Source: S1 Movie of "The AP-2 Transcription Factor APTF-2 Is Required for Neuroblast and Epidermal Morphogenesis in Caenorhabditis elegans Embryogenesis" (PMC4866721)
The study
The authors characterise aptf-2(qm27), an allele with a single amino acid change (glutamic acid to lysine) in the DNA-binding region of APTF-2. They use live imaging, cell lineaging and transgenes to ask what APTF-2 does during embryonic development.

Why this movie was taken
It belongs to the tests of whether the mutation in aptf-2 accounts for the phenotype of the strain. Two embryos are filmed together. The bottom embryo expresses wild-type APTF-2 fused to GFP, driven by the aptf-2 promoter, in the aptf-2(qm27) background; the top embryo does not express it. Left panel: DIC (transmitted light). Right panel: spinning disk fluorescence of APTF-2::GFP, apparently in inverted grey (darker = more signal; the caption does not say so). Only a single focal plane, of the embryo epidermis, is shown. Filming starts in early embryogenesis. The printed clock runs from 0 to 632 min over 317 frames, about 2 min per frame. Imaging in the study was at 20°C. Scale bar 10 µm.

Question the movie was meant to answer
How does development of an aptf-2(qm27) embryo expressing APTF-2::GFP compare with that of one without it, and when and where is the GFP signal seen?

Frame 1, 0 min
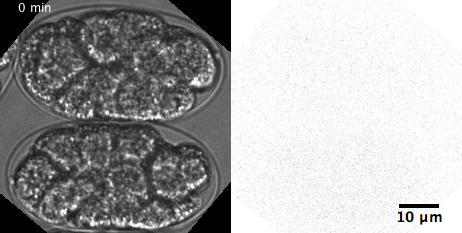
Two *C. elegans* embryos are cleaving inside their eggshells, dividing a fixed volume of yolk-rich cytoplasm into smaller cells without growing. Each consists of large, rounded blastomeres packed with refractile granules, separated by deep clefts. I would guess one to a few dozen cells in each, around the onset of gastrulation, although one plane cannot give a count. Neither has a recognisable epidermis, and the two look broadly comparable, so nothing yet separates them in shape.

In normal embryos, gastrulation moves the gut, muscle and germline precursors inside. Epidermal cells, born mainly dorsally and posteriorly, then form a junction-linked sheet that spreads over the neuroblasts and seals along the ventral midline. Actomyosin contraction of that sheet later squeezes the ovoid embryo into a worm.

APTF-2 is an AP-2 family transcription factor, and the qm27 substitution in its DNA-binding region probably impairs target-gene control. The lower embryo carries wild-type APTF-2::GFP in that mutant background; the upper one lacks it. The comparison asks whether restoring the protein restores development, while the GFP reports when and where it accumulates. At present the lower embryo is only a very faint, even haze above the upper one, with no nuclear pattern, so there may be a trace of the fusion but no clear expression.

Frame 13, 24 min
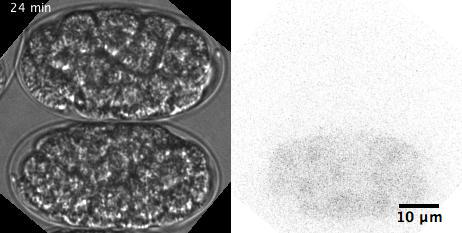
The lower embryo has begun to accumulate APTF-2::GFP while both embryos keep cleaving. Its faint starting haze barely changes until about 6 min, then rises steadily and is clear across the embryo by 16 min. From about 20 min several roughly nucleus-sized patches stand out against this haze, and they are still present at 24 min. The upper embryo stays at background, which argues against yolk autofluorescence as the source.

The steady rise suggests that most of the protein is new zygotic product, although the initial haze leaves room for a small maternal share. Because GFP needs time to fold and mature, transcription probably started earlier. The patches are probably the first nuclei importing this transcription factor, although the cytoplasm keeps a large share of the fusion.

Blastomeres in both embryos have become smaller and more closely packed. Those of the lower embryo are finer, and the upper one still shows large cleft-bounded cells at 24 min, so the lower embryo is probably somewhat older. No defect separates the two yet.

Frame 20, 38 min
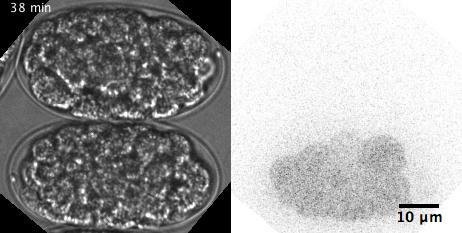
The lower embryo keeps accumulating APTF-2::GFP, but no longer evenly. The nucleus-sized patches stay visible to about 26 to 30 min and then dissolve into a diffuse signal that fills the cells by 32 to 36 min. This is what nuclear import followed by release at mitosis would produce, although nuclei leaving the focal plane could look the same. By 34 to 38 min the outline of the signal follows cell contours, and a rounded, roughly 10 µm lobe of one or more cells becomes strongest. Probably some lineages transcribe the transgene more strongly than others.

The labelled section is about 34 µm long against roughly 48 µm for the embryo in transmitted light, so fluorescence probably comes from a plane nearer the curved surface. Tissue at the poles that seems to lack the fusion may simply lie outside that plane.

Both embryos continue cleaving: large, clefted blastomeres give way to smaller, tightly packed cells between about 28 and 34 min. The upper embryo also shows a small refractile body at one pole from 34 min, possibly a polar body or bleb. Neither shows a clear defect.

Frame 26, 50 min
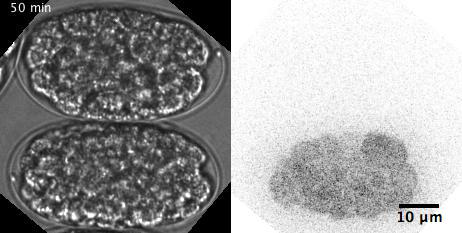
The lower embryo keeps making APTF-2::GFP as its cells divide. The strongly labelled lobe rounds into a single ball about 10 µm across at 40 min, becomes bilobed by 42 min, then settles into a flatter, tighter group that is still the most strongly labelled at 50 min. This probably shows mitotic rounding and division, with both daughters inheriting the protein, although cells shifting through the plane could look similar. A darker, nucleus-sized patch within the group at 44 to 46 min may be re-import after mitosis, but it fades into a diffuse signal.

Elsewhere, pale gaps open between labelled cells at 44 to 46 min and close again by 50 min as neighbours repack. Labelled cells now also reach further toward the previously weak pole, so that region was not simply non-expressing.

The upper embryo divides and repacks too, with peripheral cells rounding and flattening, and stays without GFP. Its refractile body is gone from 40 min, making a transient bleb or cell edge likelier than a polar body. No defect is apparent.

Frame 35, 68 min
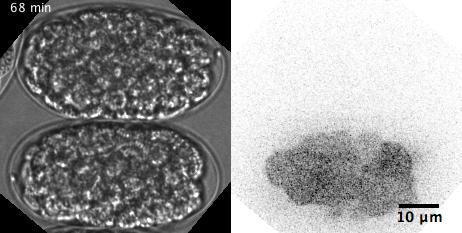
The lower embryo keeps building up APTF-2::GFP, and cell-to-cell differences are growing. A second well-labelled group now appears at the pole opposite the original strong cells. It starts to stand out around 56 to 60 min and is clearly darker than the mid-embryo by 64 to 68 min, leaving paler cells between the two groups. This probably reflects promoter activity that differs between lineages, with each cell's pool set by synthesis, inheritance and dilution, although strongly expressing cells moving into the plane would also fit.

The original group swells and rounds at 56 to 62 min, then occupies a smaller, darker area by 68 min, consistent with another division or with a cell leaving focus. Notches along the labelled outline suggest that weakly expressing cells lie at the periphery. The fusion still shows no stable nuclear enrichment.

In the upper embryo, surface cells bulge around 62 min and flatten again by 68 min, probably through division and repacking. It remains without GFP and without an evident defect, so nothing here yet shows a requirement for APTF-2.

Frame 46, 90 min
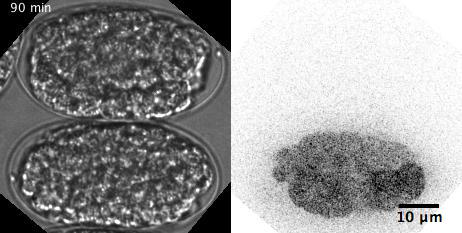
The lower embryo now gives the clearest evidence so far that APTF-2::GFP enters nuclei, though only briefly. In the strongly labelled polar group, a compact core about 4 µm across emerges at 72 min and sharpens at 76 to 80 min; a smaller one stands out mid-embryo at 74 and again at 80 min. By 82 min these foci are softening and other cells look patchy; by 90 min the signal is smoother and the polar group almost uniformly dark. The fusion probably accumulates in interphase nuclei and spreads through the cytoplasm when their envelopes break down for mitosis, though nuclei crossing the focal plane could look similar. The same patchy-then-smooth sequence ran at about 20 to 32 min and 42 to 50 min, so the import appears to recur, at lengthening intervals, as early cell cycles do when they slow.

The polar group lengthens into two lobes by 80 to 86 min, consistent with division or rearrangement.

The upper embryo, still without GFP, indents its surface around 82 to 86 min and draws back from the eggshell at one pole by 90 min. Cell repacking could explain this, so I would not call it a defect yet.

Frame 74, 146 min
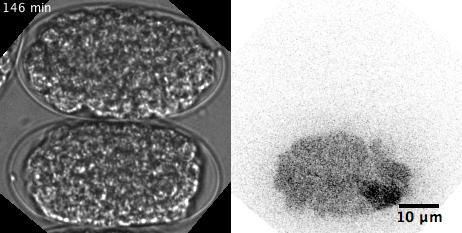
The lower embryo is restricting its strongest APTF-2::GFP to a few cells near one pole. The well-labelled group at the opposite pole fades toward mid-embryo level by 118 to 128 min, so its difference was transient. Elsewhere a moderate, fairly even signal persists. Probably promoter activity continues in one lineage while other cells dilute or degrade what they have, although strong cells leaving this plane could contribute.

Within the strong group, the protein condenses into two or three dark foci at 128 min, forms a continuous dark band by 136 min, then occupies a smaller patch at 146 min. This repeats the 76 to 90 min sequence in smaller cells, again consistent with nuclear import followed by mitotic release, but cell movement through focus remains possible. The cells' fate cannot be read here.

Small lobes and a transient cleft at 128 min suggest continuing division and repacking. Both embryos become finer-grained, and both indent or withdraw from the eggshell in places, the lower at its poles by 146 min. The upper embryo's earlier withdrawal therefore does not distinguish it as defective.

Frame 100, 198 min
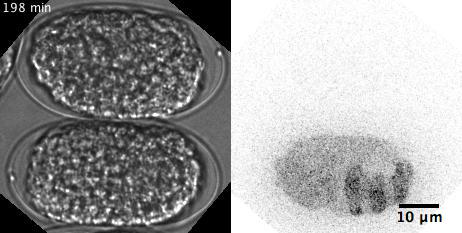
The most strongly labelled cells of the lower embryo are changing from a compact cluster into a row of elongated cells. APTF-2::GFP fills one mass at 146 to 152 min, a pale line splits it from about 156 to 160 min, and by 176 to 180 min three separate bands lie across the embryo's long axis. By 190 to 198 min each is roughly 4 µm wide and 10 to 13 µm long. Division may have supplied some of these cells, but the lengthening suggests epithelial shaping. In normal embryos, two rows of ten dorsal epidermal cells elongate transversely and interdigitate into one row of twenty (PMC5127194), so these are probably posterior dorsal epidermal cells, perhaps from the C lineage; identity is unproven. Between 180 and 198 min paler tissue appears beside the bands, which shift toward one flank, through migration or slow rotation of the embryo. Darker cores hint at nuclei, but GFP still fills the cell bodies.

The remaining signal fades by about a quarter, and the strong cells are also less dark than at 146 min, consistent with dilution, turnover or bleaching. Both embryos develop smoother outlines; the upper one remains GFP-negative, without a distinguishing defect.

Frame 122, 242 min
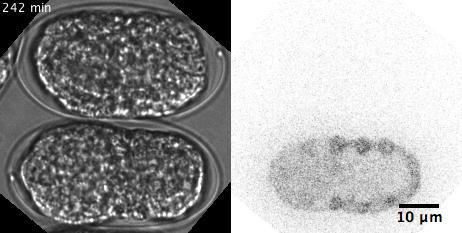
The most strongly labelled cells of the lower embryo now look like part of a surface layer around a weakly labelled interior. Through 220 min, APTF-2::GFP still marks three transverse bands biased toward one flank, while small dots appear on the opposite flank at the same axial positions. At 224 to 228 min each band joins a patch on one or both flanks as its middle fades; from 232 min only the flank patches remain, roughly three on each side, joined by a rim around the pole. Because band and patches share positions, these are probably the cut edges of long epidermal cells wrapped over the embryo, seen as the section passes deeper, rather than separate cells. The embryo seen in transmitted light changes only gradually here, which argues against a sudden roll; slow rotation or a small shift of plane remains possible. Ventral spreading itself is not shown.

The lower embryo also narrows at mid-body, with an indentation on one flank from about 222 min and a shallower one opposite. In other embryos a waist like this accompanies enclosure and early shaping. The GFP-negative upper embryo has a brief cleft at about 226 to 234 min, which is not yet a defect.

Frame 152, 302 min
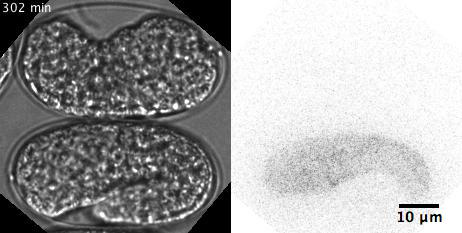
The lower embryo has begun elongating: a ventral fold opens at about 250 to 256 min, deepens through a comma-like shape at 262 to 272 min, and closes by about 284 min as the tail doubles back beneath the body. The tail tip advances roughly 9 µm toward the head between 282 and 302 min, reaching about the 1.5-fold stage. In normal embryos, circumferential actomyosin in a sealed epidermis drives this squeezing. Such steady progress suggests the sheet is intact, although closure itself is not visible.

The fold marks the ventral side, so the strongest APTF-2::GFP was posterior, supporting posterior epidermal identity. At 252 to 262 min the discrete labelled patches survive mainly along the dorsal edge. The embryo probably rolled, exchanging a view of left-right cell rows for a lateral one. The patches then merge into weak, diffuse signal by 272 min, through declining expression, bleaching or focus.

The GFP-negative upper embryo lengthens too. Its notch is visible by 264 to 270 min, opens clearly around 280 to 284 min, and is still a widening V at 302 min. Its opening trails the lower embryo's by about half an hour, which a younger embryo would explain, so this lag is not yet a defect.

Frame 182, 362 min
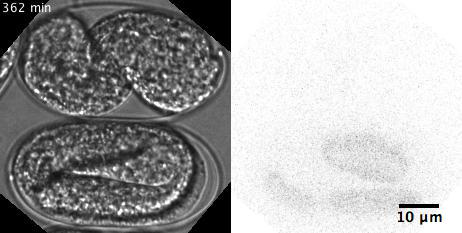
Both embryos have begun to move by muscle contraction, about 40 min apart. The lower one starts abruptly at about 306 min: from then on its internal detail is rearranged in every view, its tail tip nears the head end by 312 to 322 min, about twofold, and the narrowing body then folds past itself. Muscle twitching normally starts near 1.7-fold (PMC13072950) and then helps drive elongation. APTF-2::GFP keeps fading to a faint, diffuse signal, patchy now partly because body segments cross the plane.

The GFP-negative upper embryo elongates slowly. Its ventral notch stays open for about 60 min, twice as long as the lower embryo's, and closes near 340 min as the tail curls over. Until 342 min its tissue is quiet despite its neighbour's activity; from 344 min it flips between a curled tail and an hourglass bend with a notch on the dorsal side (346, 350 and 358 to 362 min), returning to the curl in between. The shell stays in place, so this is active bending and the waist is a posture. The muscle onset fits an embryo about 40 min younger, but it starts to move with its tail folded back only about 21 µm, against about 29 µm in the lower one. Elongation therefore lags beyond age, which favours a shaping role for APTF-2, though from one embryo.

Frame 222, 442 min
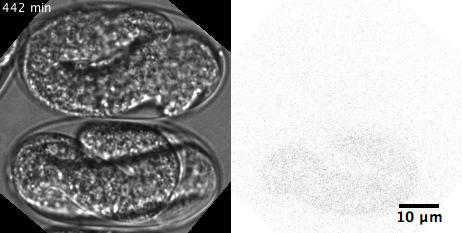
The GFP-negative upper embryo is elongating, late and unevenly, while its muscles keep bending it. Its posture changes in nearly every view: the hourglass bend returns at 370 to 372, 376 and 380 min, another bend at 404 min, with the curled tail in between. Across these swings the tail tip advances roughly 15 µm along the body from 388 to 428 min and comes near the head end by about 434 to 436 min; its position at 442 min is further back, as expected of a moving tail. The epidermis can evidently squeeze part of the body. Yet this embryo nears twofold about 120 min after the lower one, of which age explains perhaps 40 min. Its head end bulges, clefts and forms small lobes in some views (386 to 390, 432 and 442 min). Patchy tension, or weak resistance in the epidermis or the cells beneath, could let contractions deform it this way.

The lower embryo's folded, tubular body changes arrangement in every view, consistent with vigorous muscle-driven movement and continued elongation. Its fluorescence is faint and diffuse, following the moving segments, but remains well above that of the equally granule-rich upper embryo, so some APTF-2::GFP probably persists. Strong expression evidently came earlier, before elongation.

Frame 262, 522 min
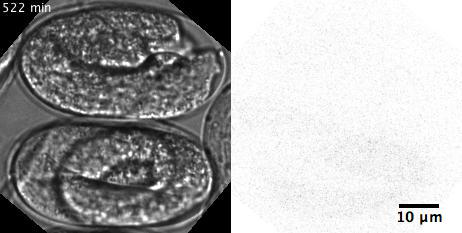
The GFP-negative upper embryo reaches about twofold but gains no clear length after that, although its muscles stay active. The tail lobe extends toward the head-end pole at 444 to 450 min and again up to about 480 min; a constriction then sets its tip off from the body. From about 484 min the tip alternates between stretching toward the pole (486, 504, 510 to 512, 516 and 520 min) and tucking in against the head (508, 514, 518 and 522 min). These reversals within 2 min are contractions, not shrinkage, and the body is not still at any point. A paralysed embryo would also stop near twofold, as muscle-assembly mutants do (PMC3419604), but paralysis cannot explain this arrest. Contraction probably fails to be converted into lasting length, or the shape is already too uneven. Notches and small lobes persist near the head and along the fold, as expected if the epidermis squeezes unevenly or cells beneath it are poorly organised.

The lower embryo is now a slender, smooth worm, probably near threefold, whose overlapping segments are rearranged in almost every view. Vigorous contraction and a continuous epidermis are therefore well supported. Its fluorescence is only about twice background, so at most a little APTF-2::GFP remains. The contrast supports rescue, though with only one embryo of each kind.

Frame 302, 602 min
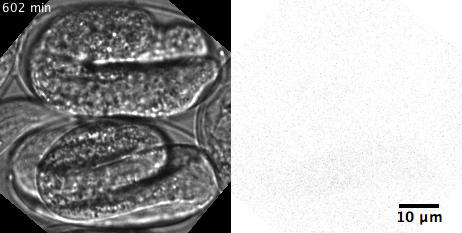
The lower embryo is now a long, slender worm, probably at or beyond threefold, and its muscles keep turning it inside the shell: loops cross, uncross and overlap differently in every view. Its trunk holds smooth, narrow contours through this bending, as expected of a continuous epidermis, perhaps already reinforced by cuticle. A very faint fluorescence remains over the body, about twice that of the upper embryo, and does not track the granule-rich segments. Because the upper embryo's granules give no such signal, gut autofluorescence is not an obvious source and residual APTF-2::GFP is possible.

The GFP-negative upper embryo stays near twofold but keeps moving. Its tail tip is stretched toward the head-end pole at 526, 532 and 538 min, stays mostly tucked against the head from 542 to 600 min, and is thrown out again in single views at 552, 578, 586, 598 and 602 min, when the fold also straightens. These brief swings are muscle contractions acting on a body that no longer lengthens, so the failure lies in shaping rather than in an absence of contraction. The widening contrast favours rescue by wild-type APTF-2.

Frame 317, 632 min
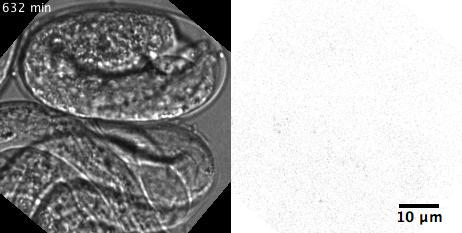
The lower embryo has probably hatched. Through 628 min its body loops within an intact oval shell. At 630 min a broad, smooth segment extends past the former shell boundary on one side, and by 632 min that side of the outline is lost and several body segments lie outside it, leaving the remaining end partly empty. In normal development, enzymes weaken the shell and the moving larva pushes through. The rupture itself falls between views, and free larvae are already moving nearby (one body passes between the eggs at 616 min), so some segments may belong to a neighbour. What faint fluorescence remained up to about 626 min is almost lost as the larva leaves.

The GFP-negative upper embryo remains inside its shell, near twofold. Its tail tip is drawn out along a fairly straight fold at 604 to 622 min and tucks in again by 624 to 632 min, so its muscles still contract, if less often than before. The head end stays ragged, with a cleft and small lobes at 628 to 632 min, suggesting a persistently disorganised surface.

One embryo of each kind thus supports rescue by wild-type APTF-2, whose strongest expression preceded elongation.

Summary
Wild-type APTF-2, an AP-2 transcription factor, probably prepares embryonic cells for later body shaping by regulating genes in epidermis or its precursors. Both embryos cleave and repack without an obvious difference for about 230 min, the upper one probably half an hour or so younger. In the lower embryo APTF-2::GFP, at first a trace, rises clearly by 16 min, becomes uneven by 68 min and is greatest overall near 90 to 100 min. It stays strongest in a posterior group, which forms three transverse cells by 176 to 180 min, probably dorsal epidermis. The signal then weakens and merges as the ventral fold forms (262 to 272 min).

The lower embryo starts twitching at about 306 min, is twofold by 322 min, becomes a slender worm and has probably hatched by 632 min. In normal embryos, actomyosin in a sealed epidermis, later aided by muscle, drives this lengthening. The GFP-negative embryo folds about half an hour later and more slowly, starts twitching at 344 min, nears twofold only at about 435 min and stays there, lumpy but moving, inside its shell.

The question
The movie answers partly. The embryo with APTF-2::GFP elongates smoothly and apparently hatches, whereas the one without it is slow to elongate beyond what its age explains, misshapen and unhatched. This supports rescue, so the qm27 change probably causes much of the phenotype. Companion movies of the paper also show aptf-2(qm27) embryos failing to elongate, one of them leaking tissue ventrally; no such rupture is evident here. One embryo of each kind cannot establish how consistently rescue works, and the upper embryo's genotype is inferred from missing GFP.

GFP is clear from about 16 min, broad by 68 min, and strongest in posterior, probably epidermal cells through about 242 min. It is faint by 442 min and close to background, though still measurable, until hatching. A single plane leaves cell identities, ventral closure and the complete expression pattern unresolved.

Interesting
1. APTF-2::GFP largely fills cells, with recurring nucleus-sized foci (20 to 26, 44, 74 to 80 and 122 to 130 min). Nuclear import may follow the cell cycle, or excess fusion may stay cytoplasmic. Confidence is moderate, because nuclei could cross focus. Volumetric imaging with a histone marker and endogenously tagged APTF-2 would test this.

2. Strong GFP persists in posterior transverse cells, yet the GFP-negative embryo's clearest surface defects lie at its head end. Weaker anterior expression may suffice, or defects may arise indirectly. I am moderately sure of the mismatch, less of its cause. Lineage-restricted rescue, with junction markers and cell tracking, could distinguish these.

3. The GFP-negative embryo's muscles start only about 40 min after the lower embryo's and keep moving it, yet it stops near twofold, the length at which paralysed embryos arrest (PMC3419604). Lack of contraction therefore cannot be the cause; patchy tension, faulty closure or poor muscle-epidermis coupling could be. The movement and the stall are fairly certain, the cause unknown. Junction, myosin and attachment reporters, plus laser cuts to measure tension, would help.

